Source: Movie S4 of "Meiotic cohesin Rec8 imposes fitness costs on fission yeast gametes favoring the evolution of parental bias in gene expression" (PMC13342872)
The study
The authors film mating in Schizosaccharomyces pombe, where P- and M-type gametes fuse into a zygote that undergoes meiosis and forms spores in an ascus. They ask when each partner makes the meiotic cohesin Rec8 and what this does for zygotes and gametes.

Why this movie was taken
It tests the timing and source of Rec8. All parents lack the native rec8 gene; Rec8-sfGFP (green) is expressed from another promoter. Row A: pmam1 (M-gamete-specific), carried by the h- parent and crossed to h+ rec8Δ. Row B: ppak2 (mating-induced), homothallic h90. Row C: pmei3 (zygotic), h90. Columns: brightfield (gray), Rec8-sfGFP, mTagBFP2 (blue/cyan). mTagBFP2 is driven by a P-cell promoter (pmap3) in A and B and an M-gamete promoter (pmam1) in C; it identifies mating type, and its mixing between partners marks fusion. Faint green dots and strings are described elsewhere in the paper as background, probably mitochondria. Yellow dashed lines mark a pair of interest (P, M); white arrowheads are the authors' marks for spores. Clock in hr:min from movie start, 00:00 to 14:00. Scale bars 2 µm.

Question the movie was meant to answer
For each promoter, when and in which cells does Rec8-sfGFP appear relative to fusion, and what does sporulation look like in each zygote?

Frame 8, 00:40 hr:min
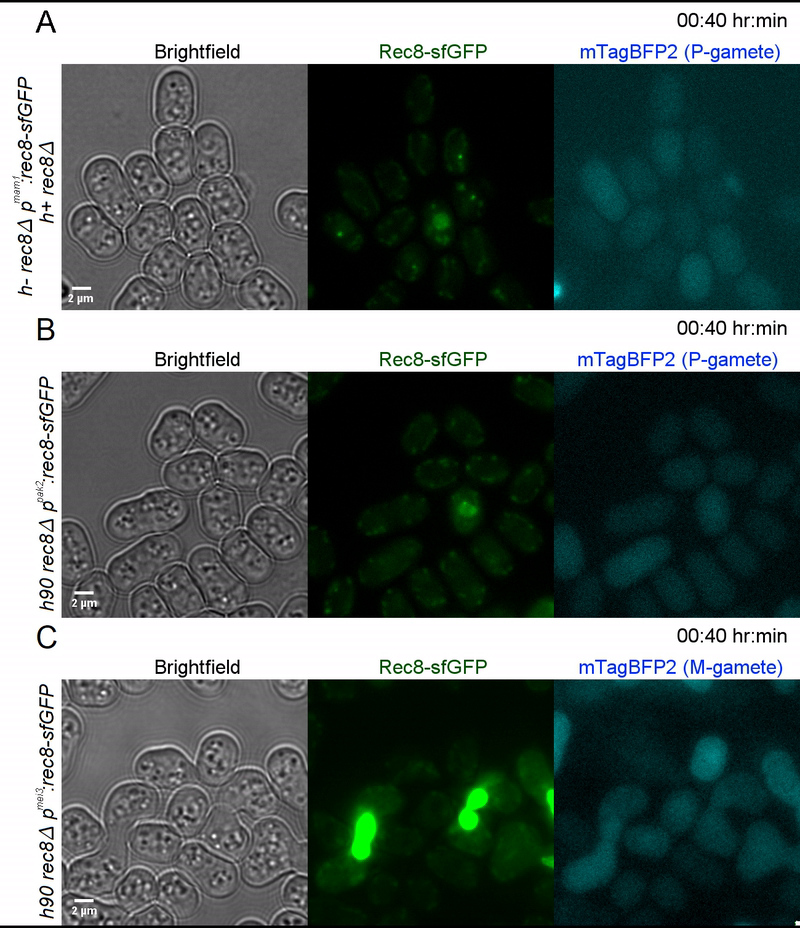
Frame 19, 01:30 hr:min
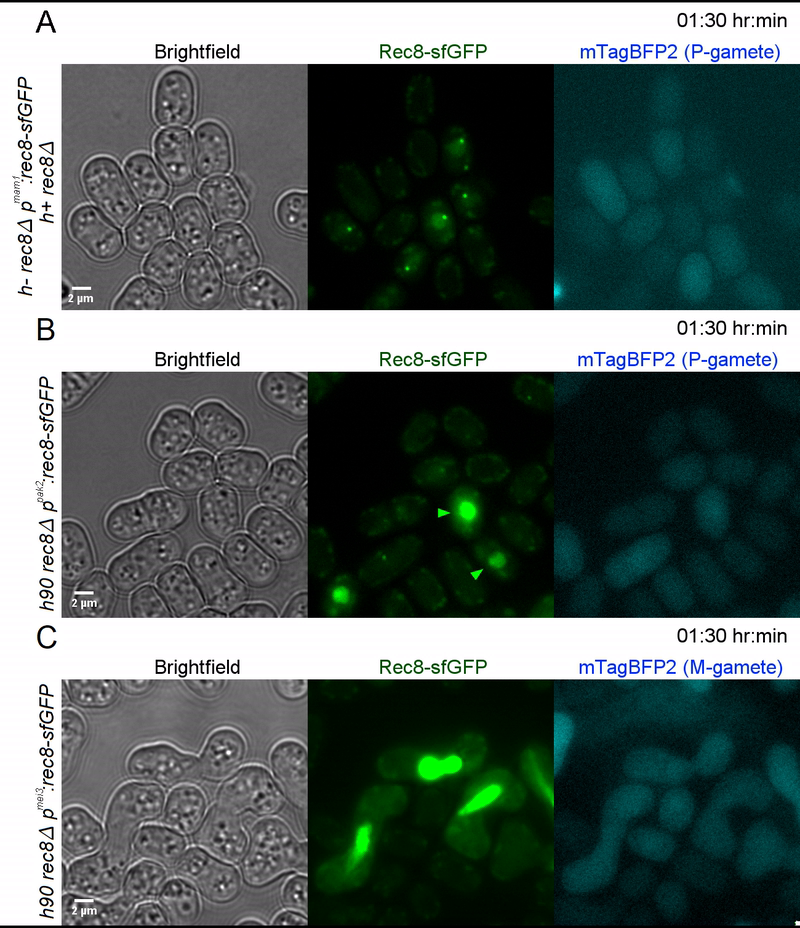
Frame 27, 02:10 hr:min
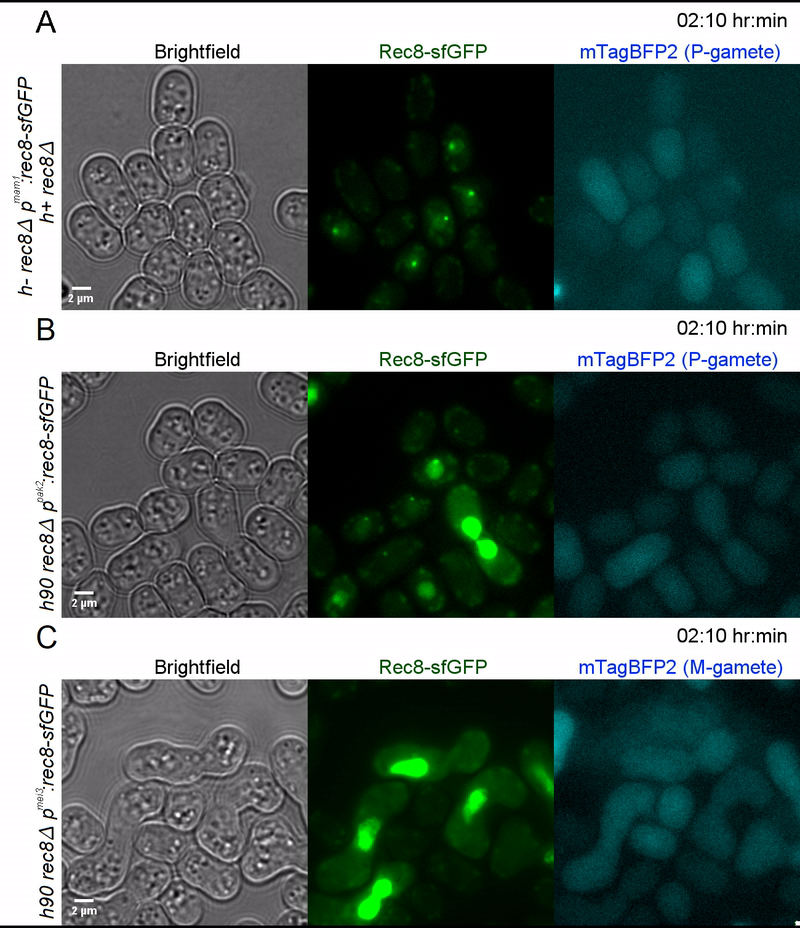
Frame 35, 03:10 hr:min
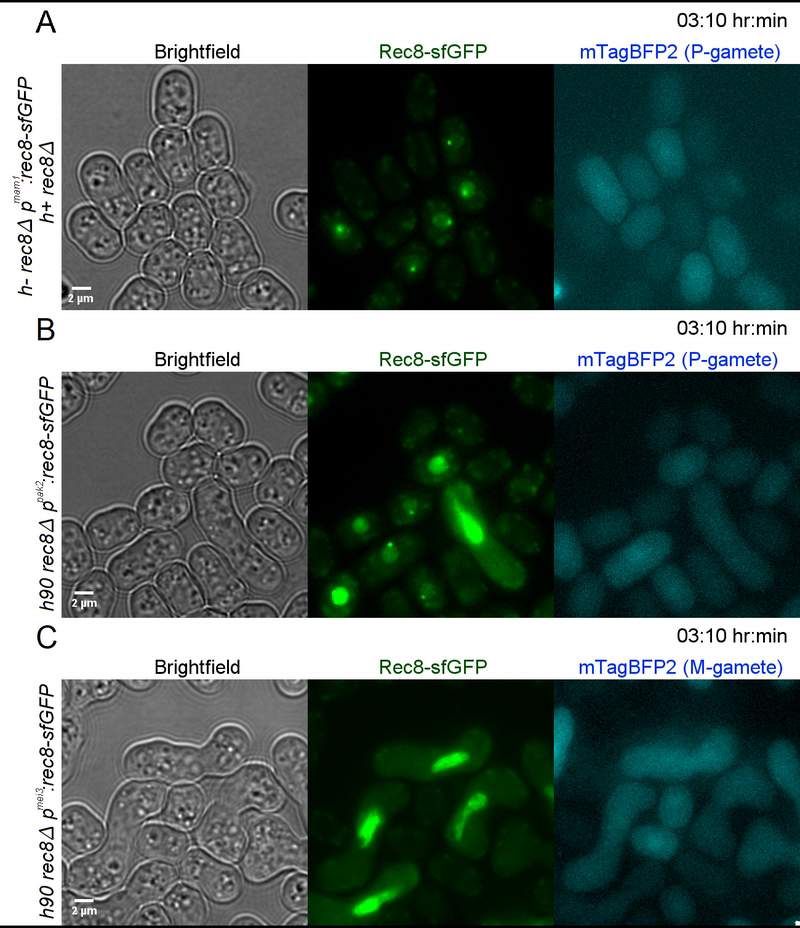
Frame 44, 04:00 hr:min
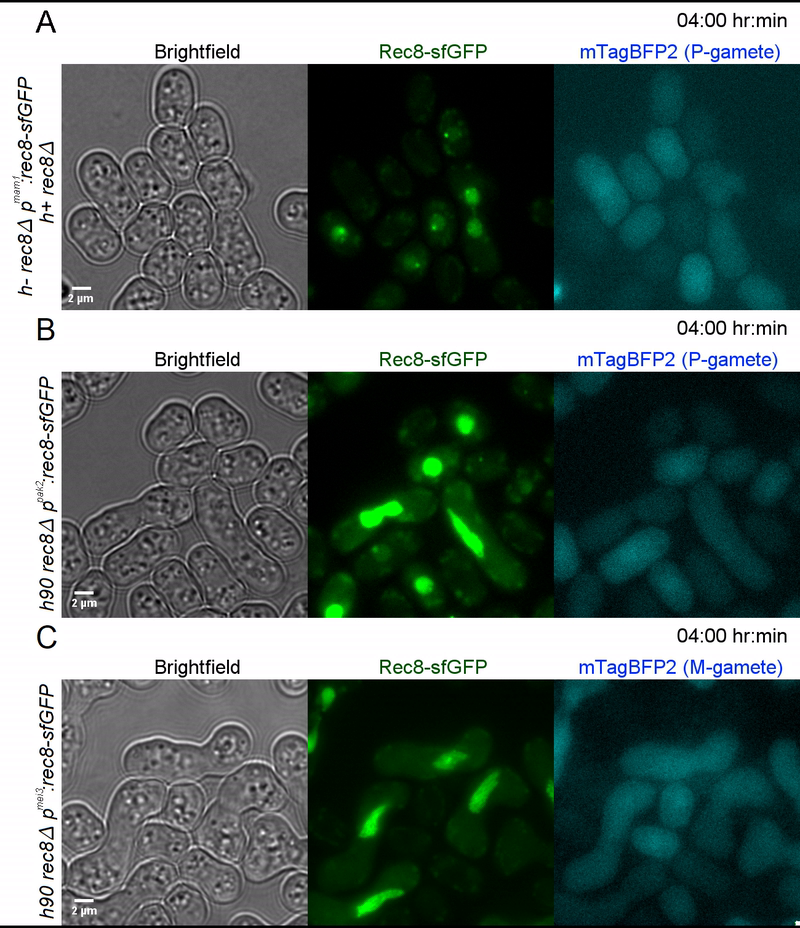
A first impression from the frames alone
Zygotes that make Rec8 only after fusion keep it in the nucleus much longer before losing it. Seen: from karyogamy to Rec8 loss takes about 5 to 6.7 h in four pmei3 zygotes, about 3 to 4 h in five ppak2 zygotes and about 3 to 3.5 h in four pmam1 zygotes. The pmam1 nuclei are by far the dimmest yet leave on time, so low Rec8 brightness alone does not explain the delay. ppak2 and pmei3 both become very bright, so excess Rec8 does not explain it easily either. Known: blocked meiotic replication prolongs horsetail movement through the Cds1 checkpoint. Inference: Rec8 arriving late relative to premeiotic S phase may delay prophase exit, or continued mei3-promoter output may replenish Rec8. Few cells and different strains and fields limit this.

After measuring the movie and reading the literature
Late-made tagged Rec8 lingers in undivided yeast zygotes
In 4 of 4 filmed yeast zygotes that began making GFP-tagged Rec8 only at cell fusion, the protein stayed in one nucleus for 5 to 7 hours instead of 3 to 4, but the cause is untested and similar late-Rec8 crosses without the tag showed little delay.

What cannot be tested here comes first: there is no spindle-pole marker, checkpoint mutant or untagged pmei3 zygote, and each strain is one field. The cause is open.

After gametes fuse, their nuclei join, sweep as a 'horsetail', round up and divide; most Rec8 goes at that division. In Movie S4, 4 of 4 pmei3 zygotes kept nuclear Rec8 for 320-400 min after nuclear fusion, against 200-250 in five ppak2 and 170-210 in three in-focus pmam1 zygotes, without overlap. Of three pmei3 zygotes viewed at the moment of loss, one split and one stretched as controls do; the marked one did neither. So at least some pmei3 zygotes reach division late.

Other movies show a related but not identical effect. With native-promoter Rec8-sfGFP, zygotes lose it at 220-250 min when both parents supply it, 270-340 from the P allele alone, and 480-630 from the M allele alone (5 of 5); removing mei3 from the P parent gives 320-380 (2 of 2). Hence the pmei3 promoter is not needed for long retention. But 0 of 5 M-only zygotes showed two masses when Rec8 vanished, and few spores followed, while both mei3-deletion zygotes divided. M-only is thus a stall or failed division, and sharing a cause with pmei3 is inference. 

Several results go against a simple timing rule. Three Rec8-null zygotes divided at about 200-210 min, so lack of Rec8 does not prolong. Untagged M-only zygotes were near normal: about 220-230 (two, S3) and 250 (one, S8), against 190-230 in wild type; the paper's untagged example panels show MI by 160-310 min after fusion. pmei3 nuclei are bright before nuclear fusion, so scarcity at S phase is not shown. Dim pmam1 is fastest, and one P-only zygote (340) overlaps pmei3. Light dose or the GFP tag sensitising these cells is therefore the main rival.

The paper reports Rec8 onset, S-phase onset, Rec8 level and ascus defects; Fig. 2 and SI Figs S4 and S5 contain no interval to Rec8 loss. The nearest opened work is PMC4359684, where a Cds1-Mei4 block lengthens horsetail movement, and PMC5674143, where Rad3-Chk1 lengthens the round stage. What is left as new is the dependence on Rec8 promoter or parental allele in tagged strains. The deciding experiment films tagged and untagged late Rec8 together, with spindle-pole markers, in cds1, chk1 and rec12 deletions.

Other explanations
1. Tag-dependent effect of Rec8-sfGFP (with mCherry-Pcn1 in S5/S6), about 50%, overlaps the best explanation. For: untagged M-only near normal (3 zygotes). Against: tagged Rec8 from both parents or early promoters is lost at 170-285 min.
2. Cds1 replication checkpoint, about 20%. For: elongated movement itself lasts longer; known block gives 4-5 h (PMC4359684); one S5 M-only nucleus has a bright Pcn1 dot at about 10-13 h. Against: Pcn1 is mostly diffuse; S onset is equal in the S5 crosses (Fig. S4J). No cds1 test.
3. Rad3-Chk1 repair checkpoint, about 20%. For: long round stage in M-only and the marked pmei3 zygote. Against: rdh54/meu13 extend horsetail only mildly (PMC5674143); round stage not long in all pmei3. No rec12 or chk1 test.
4. pmei3-specific cause (continued output, extra promoter copies titrating Mei3), about 20% for pmei3. For: M-only ends differently, so it may not be the same phenomenon. Against: pmei3 signal falls during the delay (bleaching not excluded); mei3 deletion shortened, not lengthened, M-only intervals.
5. Field, slide or light dose, about 15% for S4. Each row is one field; light sensitising only late-Rec8 cells is not excluded.

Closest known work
Nearest: PMC4359684 (opened by passage): stalled meiotic replication prolongs horsetail movement to 4-5 h through Cds1 and Mei4. Same: long elongated-nucleus stage. Differs: replication mutants, not Rec8 timing.
PMC5674143 (opened by passage): recombination mutants extend the round post-horsetail stage through Rad3-Chk1. Same: long round stage. Differs: cause; horsetail only mildly longer.
PMC4830870 (opened by passage): horsetail stage of about 2 h including rec8 mutants. Same: no-Rec8 zygotes not prolonged. Differs: no late Rec8.
PMC3711041 (opening only): dfp1-r35 fails to degrade Rec8. Differs: kinase mutant.
PMC13342872 (source, opened): same crosses, interval not reported.
Left as new: the interval difference by Rec8 promoter or parental allele in tagged strains, and its partial relief by deleting mei3 in the P parent.

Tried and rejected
Repeated-frame or clock artefact: held frames removed; unique frames match the clock. Simple lack of Rec8: 3 Rec8-null zygotes in S3 divide on time. Late but normal division as the account of M-only: rejected, 0 of 5 show two masses at loss. 'Scarce Rec8 at S phase' as the cause in pmei3: withdrawn, nuclei bright before nuclear fusion. Brightness comparison pmei3 vs ppak2: unusable, saturated. ROI traces as sole timing: rejected, boxes overlap. Uncounted: one M-only zygote in S5 appearing at about 13:40 still had Rec8 at 19:50 (censored).

